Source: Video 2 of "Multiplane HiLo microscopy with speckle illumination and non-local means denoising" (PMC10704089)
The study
The authors build a camera-based fluorescence microscope that images nine depths at once through a z-splitter prism. HiLo combines one uniformly lit image and one laser-speckle image to make an optically sectioned image; a denoising step (non-local means, NLM) is added to the processing. They test it on simulated data, a fixed slide, and the heart and brain of live zebrafish larvae.

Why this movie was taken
It is the brain imaging test. A live 6-day-old larva (elavl3:H2B-GCaMP6f), embedded ventral side down in agarose, is filmed with no stimulus or drug mentioned. Neuronal nuclei carry the calcium indicator GCaMP6f (brighter when calcium rises). The three side-by-side panels should be three depths of the same brain; which depths, and their order, are not stated. Neighbouring planes of the nine are 22 µm apart. The colour scale (apparently brightness) and the pale outlines are not explained. Field of view 530 × 510 µm; acquired at 10 Hz. Playback speed and the portion of the 73 s recording shown are not stated.

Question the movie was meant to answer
Where and when does the calcium signal change in each of the three planes?

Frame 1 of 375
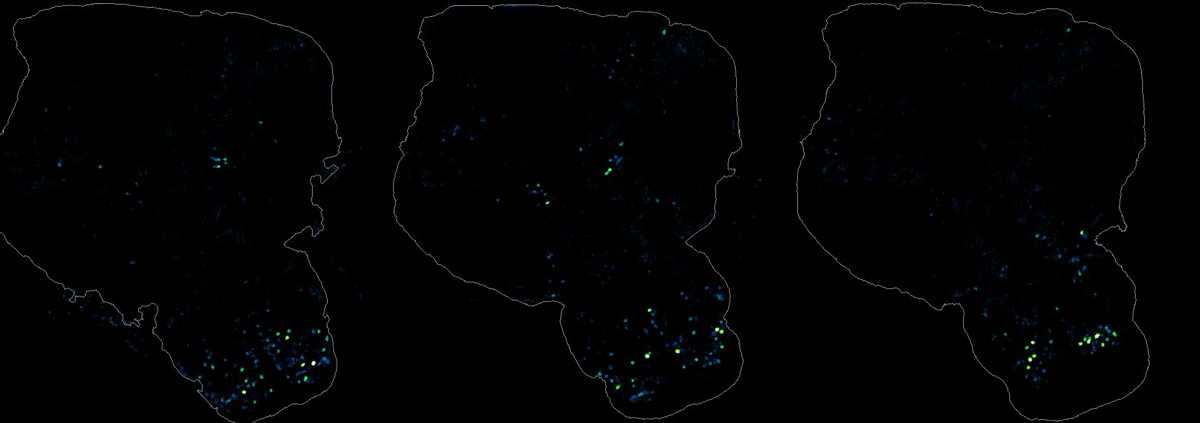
This is the brain of a 6-day-old zebrafish larva, with three depths shown side by side. The elavl3 promoter drives expression in most differentiated neurons, and the H2B tag holds GCaMP6f in their nuclei, so each dot is probably a single neuron's nucleus. When a neuron fires, calcium enters through voltage-gated channels and spreads into the nucleus, where GCaMP6f brightens. In other work a related nuclear indicator, GCaMP3, was about half as fast as its non-nuclear form, with half-decay near 2 s [PMC4244806], so nuclear signals summarize bursts of firing rather than single spikes. With no stimulus mentioned, the recording tests which neurons change calcium spontaneously, when, and whether the planes change together.

At this moment activity is sparse and regional. In all three planes the bright nuclei concentrate in the narrower lobe, which from its shape and the notches flanking it is probably forebrain, with the broad part probably containing the optic tectum. The lobe's active cells form two clusters, clearest in the right-hand plane, probably matching groups in the two hemispheres. The broad region is mostly quiet, apart from small groups, including a few neurons near its middle. Dark does not mean one thing here: the dark fields on each flank are probably tectal neuropil, which holds fibres and few cell bodies and so would be dark to a nuclear reporter, while elsewhere neurons may be present with low signal or have been removed as baseline.

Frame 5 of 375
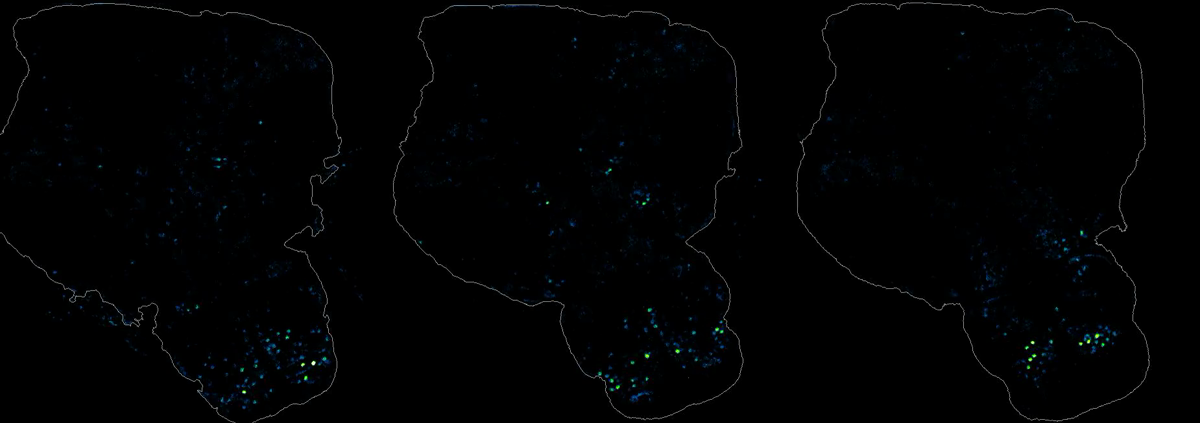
The forebrain's brightest neurons dip while new small groups of neurons begin to fire in the broad region. In all three planes the forebrain's summed signal falls by roughly 5–15% from frame 1, and several of its brightest nuclei lose about a third of theirs, although both clusters stay clearly active in the right-hand panel. A modest fall like this fits neurons whose firing has dropped and whose nuclei are slowly clearing calcium.

In the middle panel, two neighbouring nuclei brighten between the central group and the notch, one by frame 2 and the other by frame 3, then dimmer cells around them join. This staggered recruitment suggests a local circuit in which a few neurons fire first and their neighbours follow, by shared input or mutual excitation; the movie cannot separate these. Over the same frames the central group fades, so the two groups are probably driven separately. Near the base of the lobe in the right-hand plane, nuclei now appear on both sides, perhaps paired groups, but most are still too dim to call an event.

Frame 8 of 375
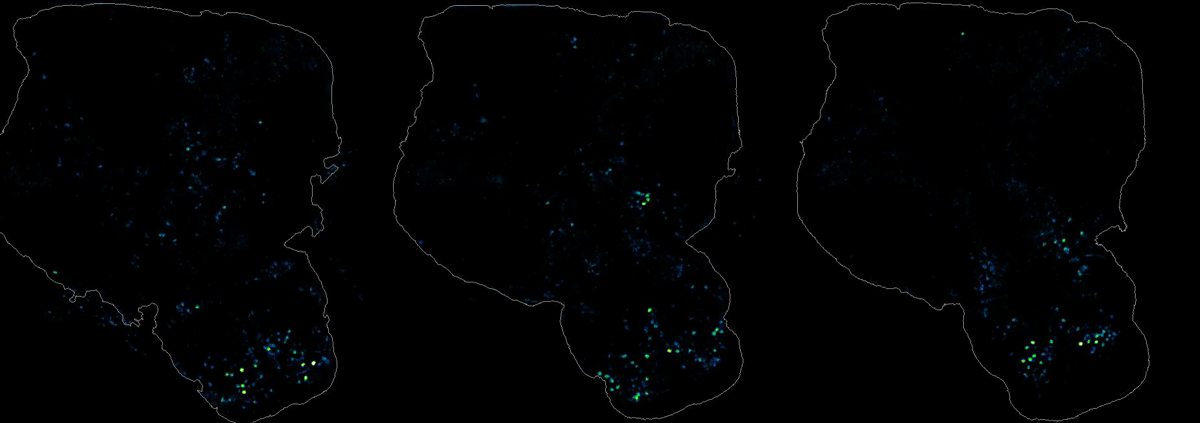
Neurons across the broad brain region join the activity in all three planes, so firing is no longer almost confined to the forebrain. In the left panel, a few cells along the middle of this region, mostly just to the notch side of the midline, have been brightening since about frame 3; many dimmer ones step up together between frames 6 and 7 and stay up at frame 8. Onset this close across separated cells suggests shared input more than neighbour-to-neighbour spread. The middle plane behaves alike: its notch-side group gains members and about half as much signal again since frame 5, although a few central cells are not part of the rise.

In the right-hand plane, the paired groups at the lobe's base strengthen on both sides, with more signal on the notch side, which supports the suspicion of matching populations across the midline. In the forebrain the dip of the earlier frames has stopped. Its membership shifts instead: one cluster gains bright nuclei beside cells that hold steady, while in the other a neuron dims and its companions remain bright. Those clusters are therefore probably individually driven cells, not one uniform unit.

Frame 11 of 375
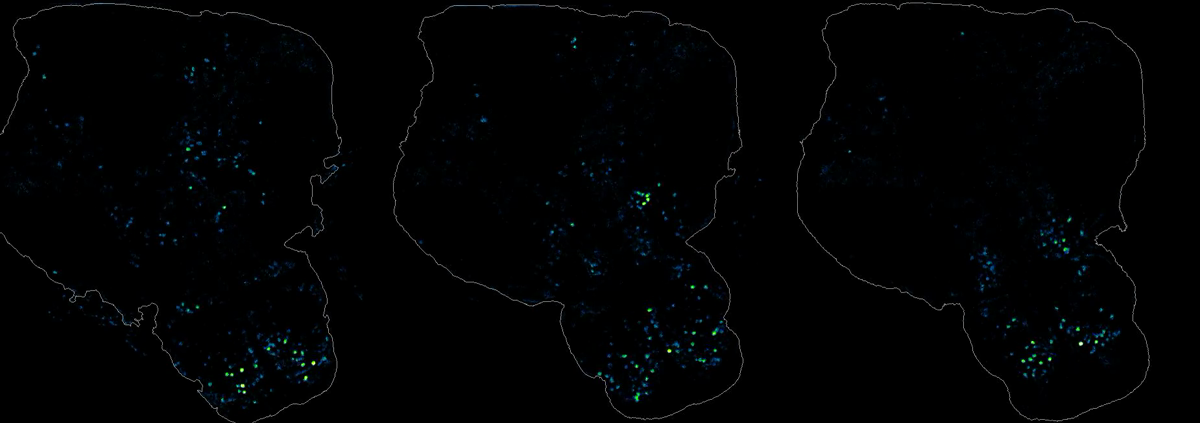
Recruitment now widens in every plane, mostly as more neurons join populations that were already active. In the middle plane's forebrain, two nuclei near the lobe's base on the notch side brighten by frame 9. More then come up around the steady cells of both clusters and stay up through frame 11. Such ensemble growth probably reflects shared drive or local excitation pushing further cells to fire, although slow nuclear calcium blurs the true firing order.

The broad region follows the same trend and more steeply. In the left plane, neurons along its middle strengthen, one sharply by frame 10. In the middle plane, the notch-side group keeps growing and dim nuclei come up around it, in nearby patches and on the opposite side of the midline. The paired groups strengthen in the right-hand plane, with more distinct active cells on the notch side. That regions and depths rise together over the same few frames suggests a common drive to much of the imaged brain. Some forebrain cells and a lone nucleus at the far end dim meanwhile, so a uniform brightness change cannot explain everything.

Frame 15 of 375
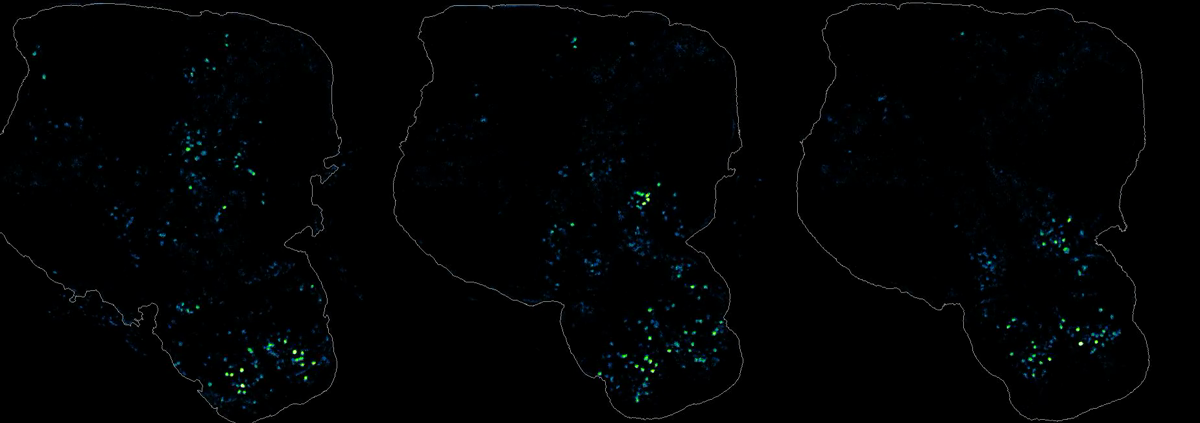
The rise continues across the brain, so activity is still spreading more than it is being redistributed. Many more neurons brighten than dim, and the forebrain, the midline band, the middle plane's notch-side group and the right-hand plane's paired groups all gain signal over frames 11 to 15. Simultaneous growth in separate regions and depths points to shared drive, such as a change in arousal or sensory input, but the movie reports no trigger.

Within this growth, individual cells still differ. In the middle plane, the forebrain cluster farther from the notch strengthens: several neighbouring nuclei brighten over frames 12 to 13 and stay high, so their firing probably outpaces calcium clearance. In the right-hand plane, by contrast, several nuclei of a similarly placed cluster dim by frame 15 while two cells nearer the lobe's base come up. In the broad region, the middle plane's notch-side group holds its core and adds strength in adjoining cells. In the left plane, further nuclei beside the midline band and toward the far end become clear. The paired groups in the right-hand plane remain stronger on the notch side.

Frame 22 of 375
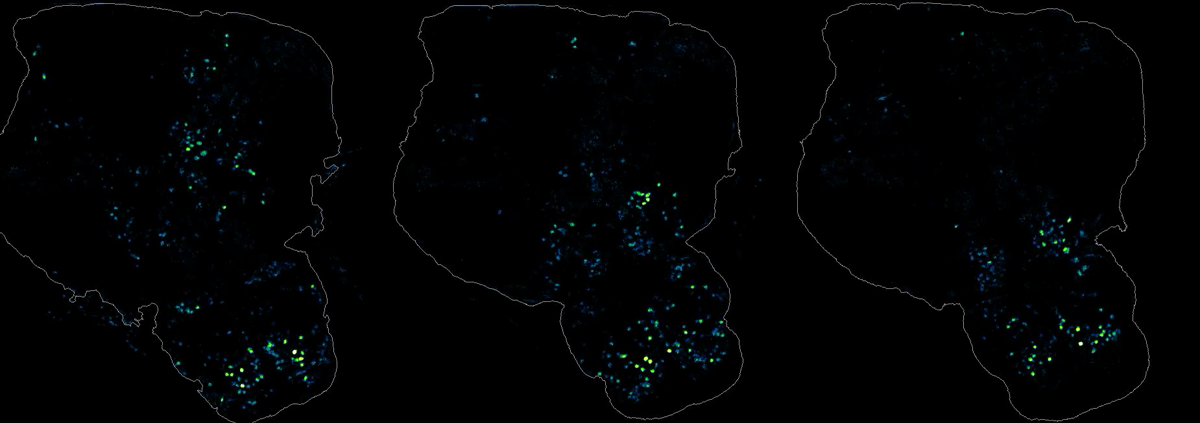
The brain-wide rise is slowing as it approaches a plateau: nearly every active population is still gaining signal, but more slowly, and few new regions are joining. The midline band has grown about fourfold since frame 1 and the middle plane's notch-side group nearly as much, while the forebrain, already active, has gained less in proportion. A slowing rise is expected as calcium clearance catches up with entry, even if firing continues unchanged.

In the middle plane, a nucleus between the two forebrain clusters, bright earlier, strengthens again from about frame 19 and ends among the brightest cells there. Several immediate neighbours stay level, so it was probably driven individually. In the right-hand plane, cells of the notch-side forebrain cluster strengthen while the opposite cluster stays level, extending the unequal activity seen at frame 15. The left plane's midline neurons remain high, and scattered nuclei toward the far end stay bright. The paired groups remain in the right-hand plane. Activity has thus grown within the same set of regions rather than travelling across the brain as a wave.

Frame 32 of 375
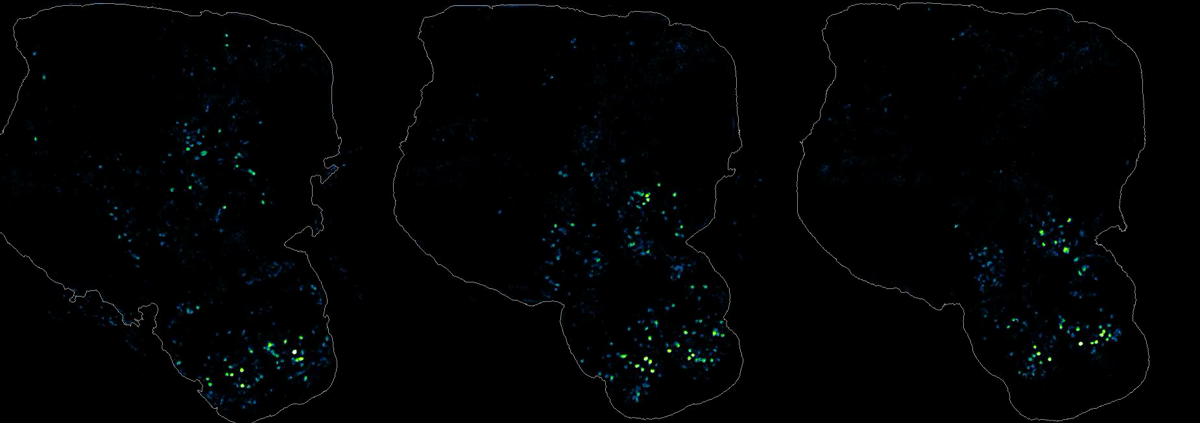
The brain-wide surge reaches its crest and begins to turn over, at slightly different times in different places. The left plane's groups toward the far end decline first and most, from about frames 23 to 26. Its midline band and its forebrain then ease together from crests at frames 22 to 28. The middle and right-hand planes' forebrain and notch-side groups are still near their maximum at frame 32. Such a slow, shared turnover fits drive that is fading, with calcium being pumped out and nuclear GCaMP6f lagging behind; depth- or region-specific differences in drive would explain the spread.

Individual cells depart from it. In the midline band, the brightest cell dims, several cells on the notch side hold, and one neuron in the band's lower part newly brightens by frame 32. In the middle plane, isolated nuclei toward the far end fade while the forebrain cluster nearer the notch strengthens. The right-hand plane keeps its unequal paired groups, with a few notch-side neurons brightening. These opposite changes argue against bleaching or a general loss of brightness as the whole explanation.

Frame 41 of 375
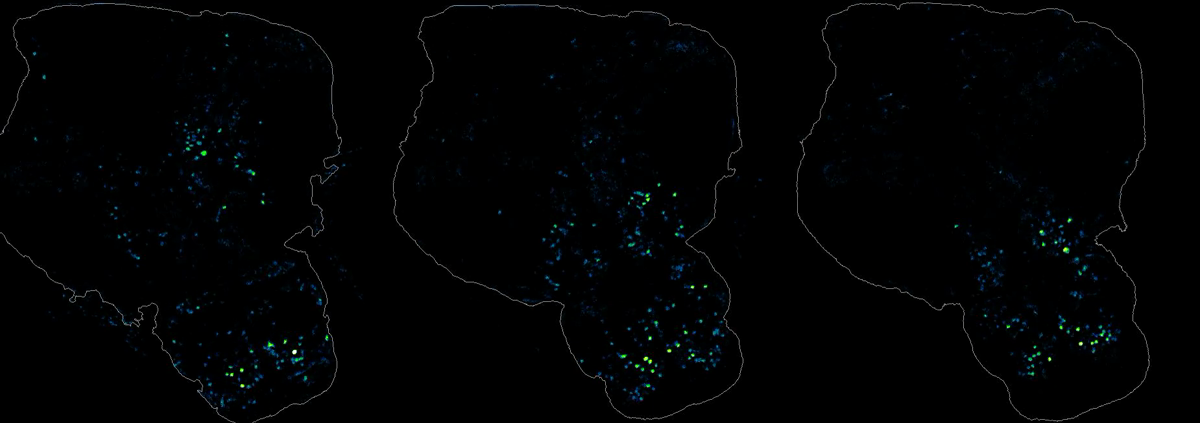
The surge is now receding across forebrain and broad region alike, while a few neurons take the opposite course. In the middle plane, many outer cells of the notch-side forebrain cluster dim from about frame 34 and are lower by 41, and the brightest nuclei of the opposite cluster weaken as well, though its core remains bright. A pair of nuclei nearer the lobe's base brightens over the same frames and holds. A general brightness loss cannot produce this mixture. More likely, firing drops in most cells so that calcium clearance outpaces entry, while others are still driven.

The left plane behaves similarly: notch-side forebrain cells fade while one neuron at the lobe's edge brightens. In its midline band, one bright cell strengthens a little as several neighbours continue to fade. The middle plane's notch-side group in the broad region follows the same course: its brightest nuclei have been falling since about frame 28, whereas cells beside the notch itself hold. Its decline of about 8% is close to the forebrain's, which suggests drive shared between the two rather than independent.

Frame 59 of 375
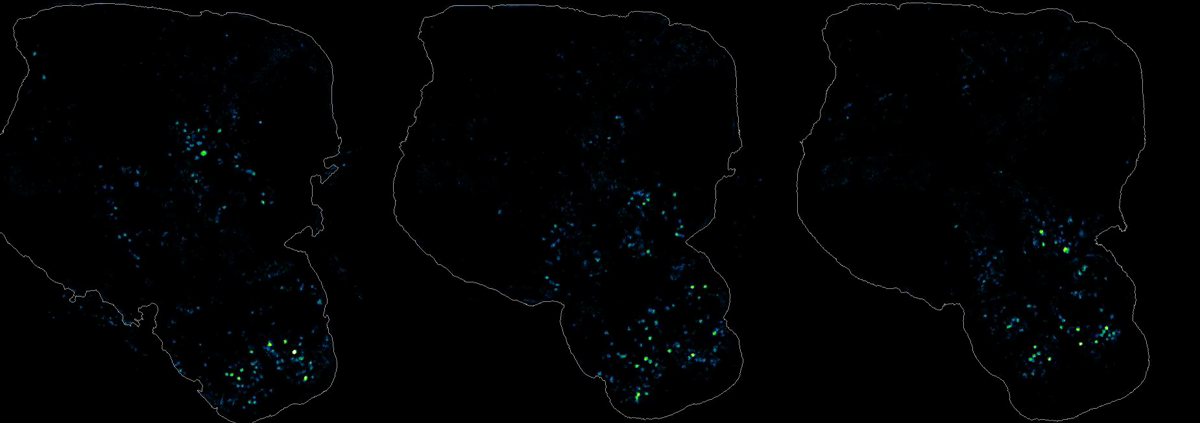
The decline continues steadily in all three planes, and individual cells flare on top of it. The middle plane's notch-side group keeps dimming in its brightest nuclei, without a distinct new onset, while cells near the notch itself hold. The bright core of the opposite forebrain cluster weakens by a similar slow course. Parallel, gradual declines in separate regions fit a shared drop in firing, with calcium cleared slowly from the nuclei.

New activity replaces some of what is lost. In the middle plane, a neuron near the lobe's tip and another at its notch-side edge brighten by about frame 56 and stay bright. The left plane gains a bright neuron in the notch-side forebrain by frame 59, as the one at the lobe's edge fades, and the midline band's most persistent cell holds its signal while many of its neighbours lose theirs. In the right-hand plane, two notch-side forebrain neurons brighten, and only faint nuclei appear in the otherwise quiet broad region. Such turnover suggests shifting membership within persistently active circuits, each cell receiving its own bursts while the common drive fades.

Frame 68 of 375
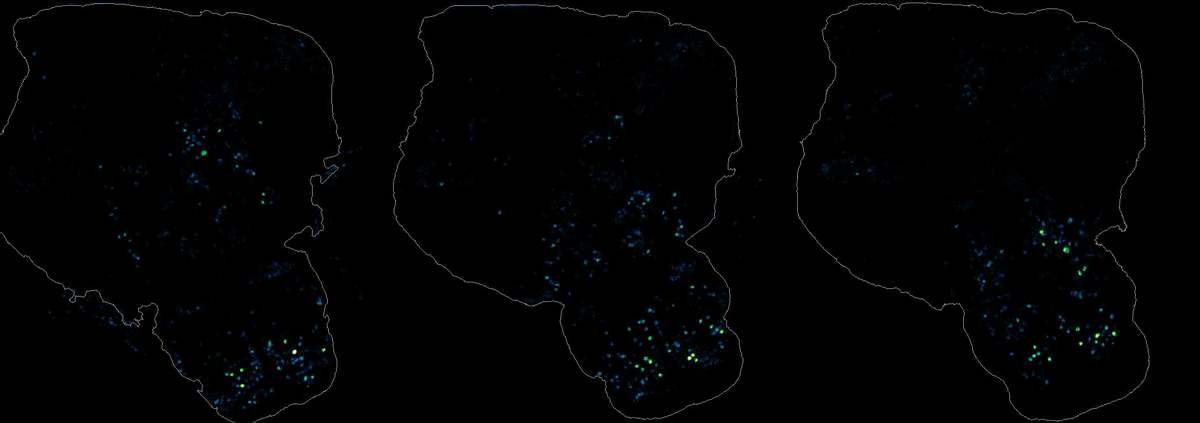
The middle plane's forebrain replaces one set of active neurons with another within the same lobe, as the wider surge keeps waning. Two close notch-side neurons strengthen, one by about frame 62 and the next from 63, and form a compact bright group that is among the brightest there at frame 68. Several cells near the notch-side edge follow. Meanwhile the pair near the lobe's base fades, as do the tip and edge neurons that came up by frame 56, so their activity was brief. Such stepwise recruitment of close neighbours suggests shared input or local excitation.

The opposite cluster's core dims only slightly. In the left plane, the midline band loses about a quarter of its signal in these few frames as many of its neurons fade, but its brightest cell nearly holds and is now conspicuous against its quieter neighbours. A forebrain edge neuron there brightens sharply by frame 68. In the right-hand plane, a notch-side forebrain neuron strengthens again, while one neuron in the broad region's far-side patch rises from nothing to a weak signal by frame 65, with little sign of wider recruitment.

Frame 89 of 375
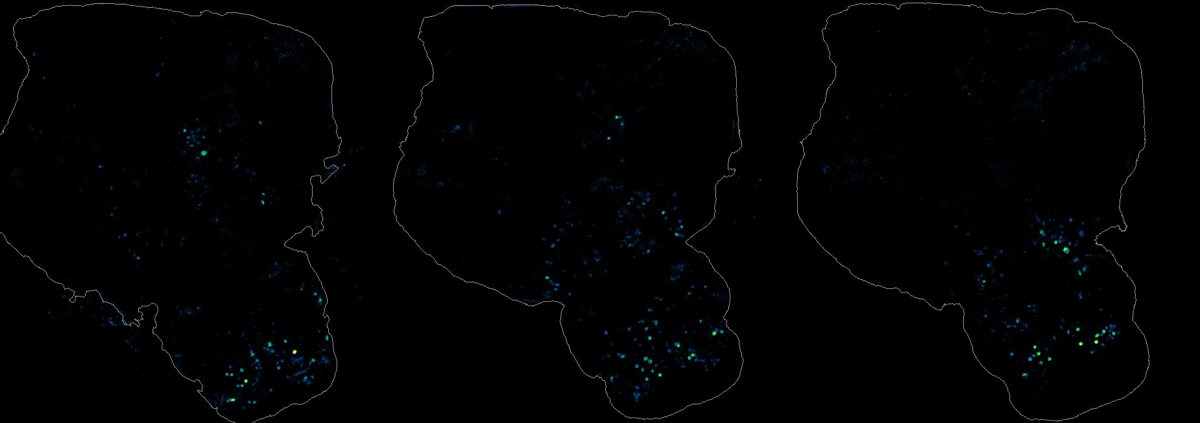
The left plane's forebrain recruits a brief ensemble on the notch side, while activity elsewhere goes on declining. An edge neuron peaks near frame 70, and several neurons deeper in the cluster brighten by frame 75. Most are falling by frame 82 and dim by frame 89, and another edge cell rises by about frame 79, peaks near 82 and is fading at 89. The cluster's brightest neuron stays the brightest throughout, although it loses about a third of its signal, so these cells probably share a transient input superimposed on steadier drive.

The middle plane's compact notch-side group stays bright to about frame 82, then weakens together with the opposite cluster's core, as expected when firing falls and calcium is cleared. In the right-hand plane, the paired groups thin out, about twice as much away from the notch as beside it, and the far-side patch fades.

The left midline band loses many dimmer cells, but its brightest neuron persists almost unchanged. This selective persistence argues against a uniform brightness loss and suggests that the neuron is still being driven after the population around it has gone quiet.

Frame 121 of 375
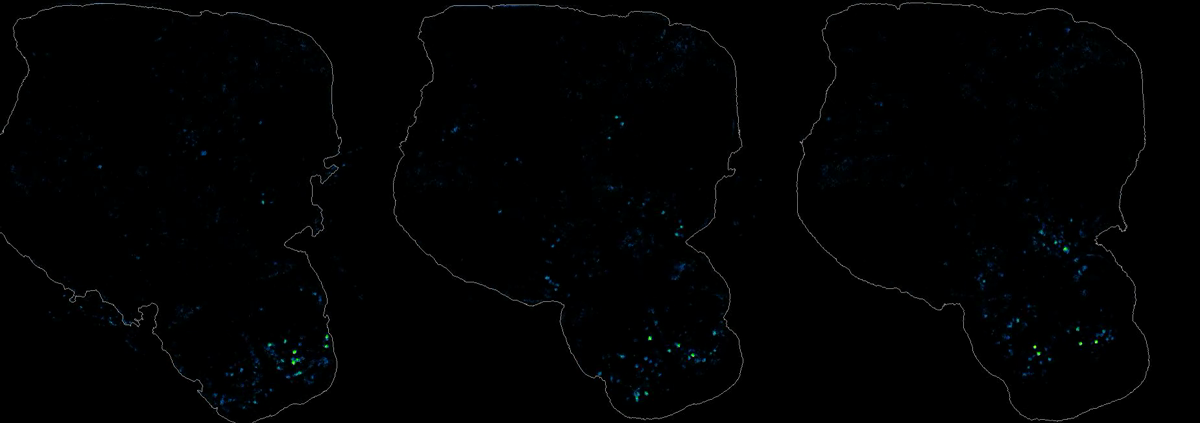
The forebrain stays active while the broad region quietens further, and neurons within the lobe peak in turn. In the left plane, the cluster farther from the notch, still bright at frame 89, fades by frame 121, while a compact notch-side group strengthens from about frame 110. The middle plane also turns over: two neighbouring cells in the far cluster stand out around frames 105 to 110 and are dim by 121. A nucleus between the clusters, weak around frames 100 to 105, peaks near 110 and is declining by 121, when an outer notch-side cell that had dimmed brightens again. These opposite changes suggest drive shifting between subsets, perhaps between the two sides.

The surge that once filled the broad region has now largely run out: the left midline band is back near its level at frame 1. Its brightest cell, which outlasted its neighbours, now declines steadily to about half its earlier signal, so it was not permanently driven. The middle plane's central cells dip around frame 100 and return by 121, consistent with repeated bursts of firing. The right-hand plane's forebrain clusters and its notch-side base group persist.

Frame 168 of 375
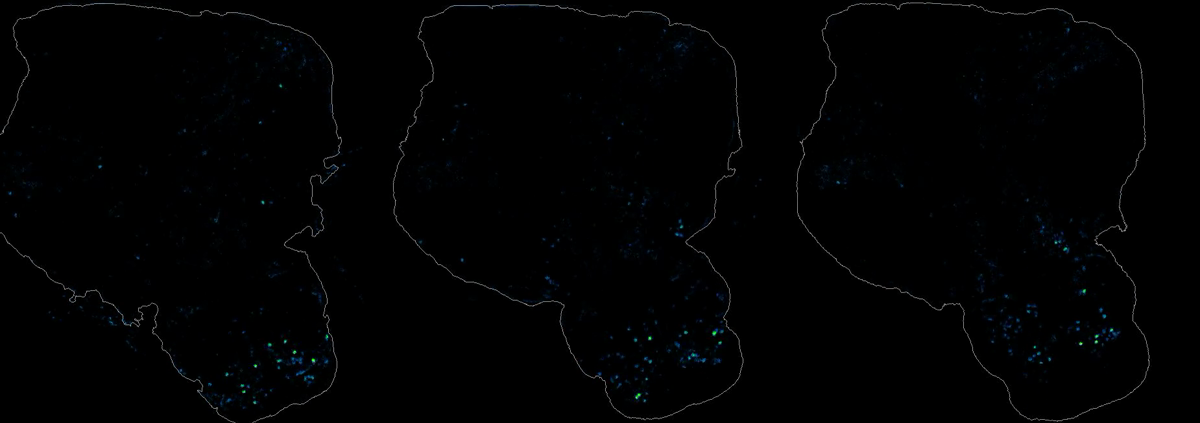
The forebrain keeps cycling through different active neurons, and the two sides are not simply taking turns. In the right-hand plane, a neighbouring pair in the cluster farther from the notch peaks around frames 129 to 133 and stays bright to about 145. Over frames 137 to 145, notch-side cells flare as well, and their brightest neuron falls by 152 as another nearby peaks. This overlap speaks against drive that simply alternates between sides. More likely, small subsets on each side receive their own bursts, with calcium clearing when firing drops.

The left plane's compact notch-side group fades by frame 137 while several far-cluster neurons brighten and persist. In the middle plane, the far cluster's tip cells surge near 152, then partly decline.

The broad region stays sparse: the middle plane's central cells fade, and the right-hand paired groups weaken. One neuron at the lobe's base there instead rises steadily through frame 168, an isolated far-end neuron strengthens in the left plane, and a previously dark neuron in the right-hand plane's far-side patch switches on from about frame 160. These separate onsets argue against general dimming.

